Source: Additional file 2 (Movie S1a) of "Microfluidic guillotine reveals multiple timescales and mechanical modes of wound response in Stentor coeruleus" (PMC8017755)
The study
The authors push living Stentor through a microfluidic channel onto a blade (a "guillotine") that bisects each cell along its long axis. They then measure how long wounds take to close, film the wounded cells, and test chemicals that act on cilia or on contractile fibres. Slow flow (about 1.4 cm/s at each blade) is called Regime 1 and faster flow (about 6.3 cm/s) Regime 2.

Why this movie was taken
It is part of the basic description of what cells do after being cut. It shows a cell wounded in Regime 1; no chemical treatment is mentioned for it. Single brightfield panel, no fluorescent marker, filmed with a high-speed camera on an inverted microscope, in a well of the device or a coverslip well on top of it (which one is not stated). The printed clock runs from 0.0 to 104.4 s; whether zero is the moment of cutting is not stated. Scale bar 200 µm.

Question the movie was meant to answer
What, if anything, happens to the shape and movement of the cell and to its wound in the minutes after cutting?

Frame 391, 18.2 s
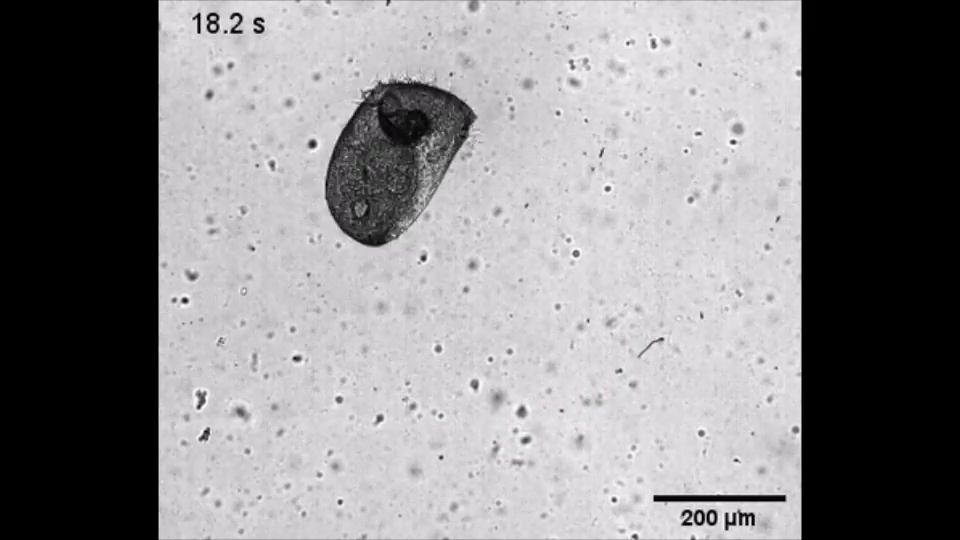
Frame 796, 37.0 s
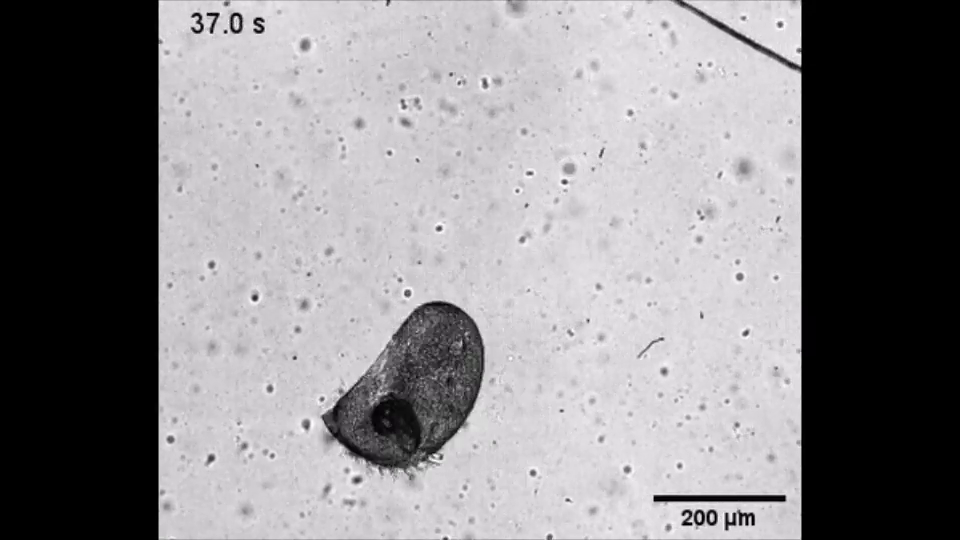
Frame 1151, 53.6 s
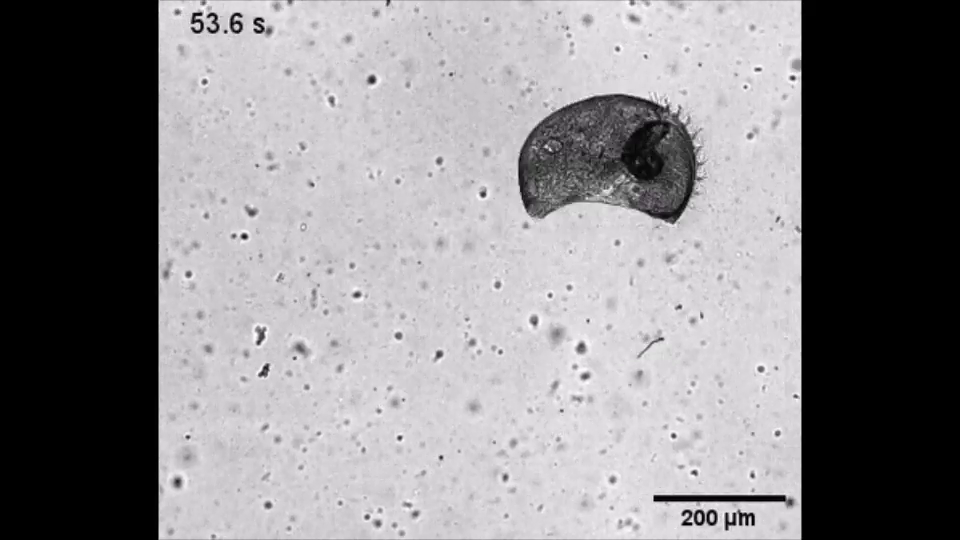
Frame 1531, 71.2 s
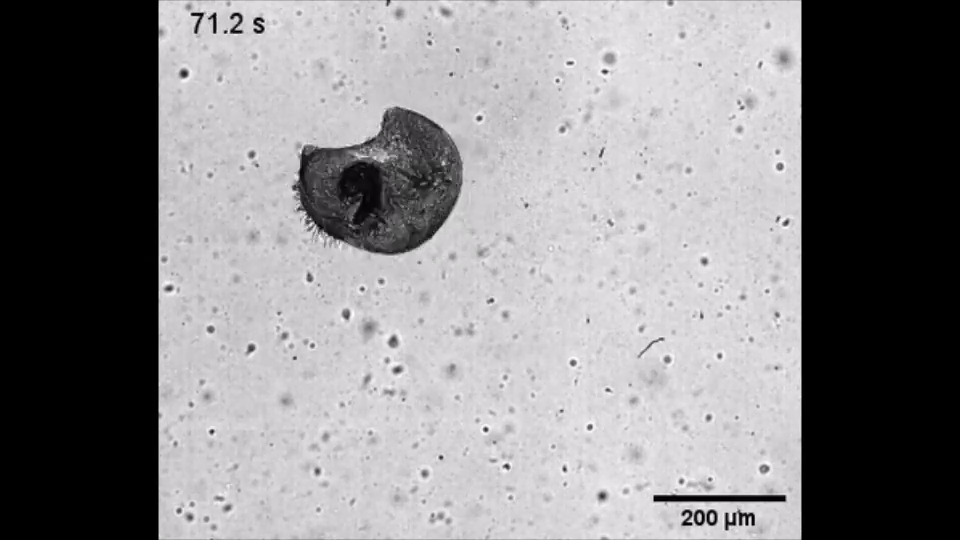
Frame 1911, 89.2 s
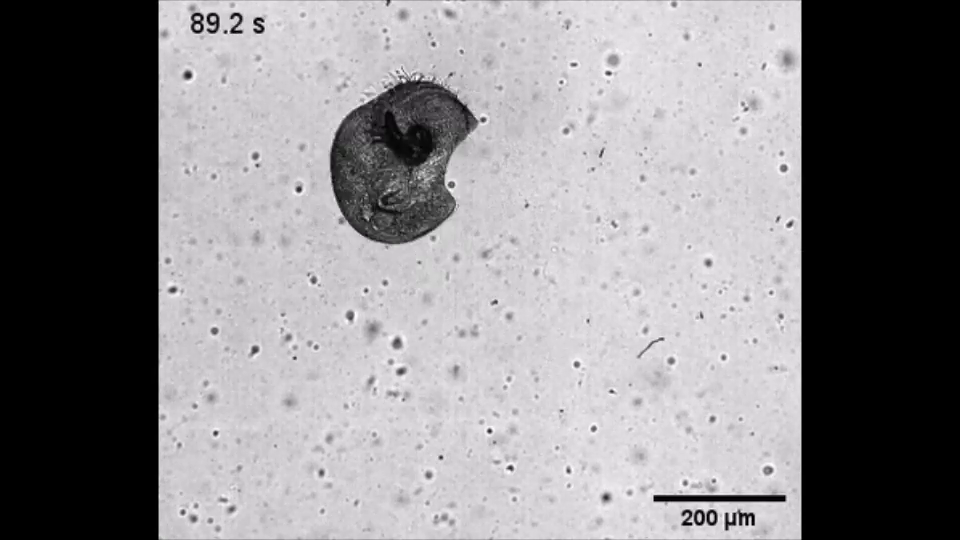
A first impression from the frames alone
Fold develops in two mechanically different stages: outward bowing, then flank shortening in about 8 s, then arrest. Seen: from about 37 to 58 s the flank dips while its front and rear corners stay about 205 µm apart and the convex side lengthens. From about 59 to 67 s the corners come to about 145 µm apart and the visible flank outline shortens by roughly a quarter. The shape then nearly stops changing to 104 s. Known: whole-cell myoneme contraction in Stentor takes milliseconds, so neither stage is that twitch. Inference: the first stage could be km-fibre extension of one side against a flank that cannot lengthen. The second could be slow local cortical or myoneme tension that ends in a force balance. Flank surface tucked out of view could mimic shortening.

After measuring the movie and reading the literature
Wounded Stentor bends slowly, then abruptly draws in
In the one cut cell that was filmed this way, this single-celled pond animal bowed slowly around its wounded side for about 20 seconds, then the two ends of that side came about 30% closer in roughly six seconds, with only slow closing afterwards.

A Stentor cut lengthwise is known to fold around its wound. Does it do so in two mechanically different stages? Only one cell can be measured, so what follows is 1 of 1, and no cause was tested.

I outlined the cell in every available image and checked outlines by eye. From 0 to 58 s the outline lengthens by about 12% and projected area rises 11%. Between 39 and 58 s the pale flank dips from 11 to 31 µm deep while its corners stay 203-211 µm apart and its visible arc gains only about 3%. The opposite side lengthens from 573 to 599 µm. The outward bowing is real, though it continues a change that began with the movie.

At about 59 s behaviour changes sharply. In 5-7 s the corners approach from 205 to 144 µm and the flank arc drops 26%. Two breaks fit far better than one or none, and the shortened values hold for several thresholds. The rear corner nears the oral pouch by about 60 µm; the front corner keeps its distance. The convex side has no break at 59 s. The shape then holds for about 14 s, after which the corners close another 13%, so arrest is temporary.

Focus and stage are steady from 59 to 64 s, so the step is not optical. Background sharpness jumps at 65-66 s, however, so creases and striae seen later are not evidence. An unexplained paling at 44-54 s, faster rotation and slower swimming leave tilt or swimming forces as possible contributors.

Speed excludes the ordinary twitch: one poked cell shortens about 15% in some 20-30 ms. Stage one could be re-elongation, which the paper times at 1-2 min. Against this, end-to-end length grows little after 30 s. Stage two could be active shortening, or the rear folding partly out of plane; small area loss and a dark line before the focus jump make some tucking plausible. One focal plane cannot decide.

The paper presents this movie as its contraction example, with stills at 0, 47, 63 and 104 s and one overall timescale. Its plot of wound diameter in three cells could not be opened and may already show the step. No other opened movie has a comparable wound. What remains is a quantified, uneven time course of a known response in one cell.

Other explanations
1. Slow active shortening of wound edge or local cortex (30%). For: the wounded side shortens, the convex side does not; longest diameter returns to its starting value (261 v about 262 µm). Against: no 3D view; KI left contraction time unchanged in the paper, an argument against myonemes, though KI is a crude drug.
2. Ordinary myoneme twitch (under 2%). The poked cell in file 10 shortens about 15% in some 20-30 ms (1 cell; needle overlaps the cell before the twitch).
3. Whole-cell tilt or roll (10%). For: diameter and area fall. Against: pouch outline and front-corner distance do not change. Tilt of the rear alone is not excluded and merges with the preferred reading.
4. Focus, stage or segmentation artefact (under 3% for the shortening; likely for the texture change at 66 s).
5. Hull corner sliding to another outline point (under 5%). Chord changes continuously and total perimeter drops 36 µm.
6. Swimming forces or sudden release of an obstruction (cannot exclude, about 5%). Rotation rises from about 75 to 225 deg/s before the step and to 295-347 at 64-70 s, and speed falls from 228 to about 91 µm/s across it. The paper found NiCl2 left contraction time unchanged, which argues against cilia in general.

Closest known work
PMC8017755 (opened) is the nearest: same cell, same folding, one overall timescale, unviewed wound-diameter traces. Left as new: the flank/convex arc traces and the 5-7 s step in this one cell, provided Fig. S3b does not already show the step. It cites Tartar for longitudinally cut Stentor folding over themselves (not opened). PMC8511388 (opened at passages): Stentor cortex, Km fibres, myonemes; no fold kinetics found. PMC13525611 (opened at passages): guillotine wounding, syntaxin knockdown, vacuoles, survival; no fold kinetics found. PMC11018760 (abstract only): compression device for Stentor surgery.

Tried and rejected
Automatic contractile-vacuole tracking jumped between bright spots after 58 s and was not used. Splitting the flank at its deepest point is noisy before 58 s. The cell looks paler from about 44 to 54 s and returns to its former darkness by 60 s (integrated darkness 22,000, 20,100-20,300, 22,055): unexplained, and could mean a change of height or tilt before the step. Interior creases after 66 s rejected as evidence because focus changes. Six literature searches showed no fold-kinetics study by title or opening. Fig. S3b could not be opened.

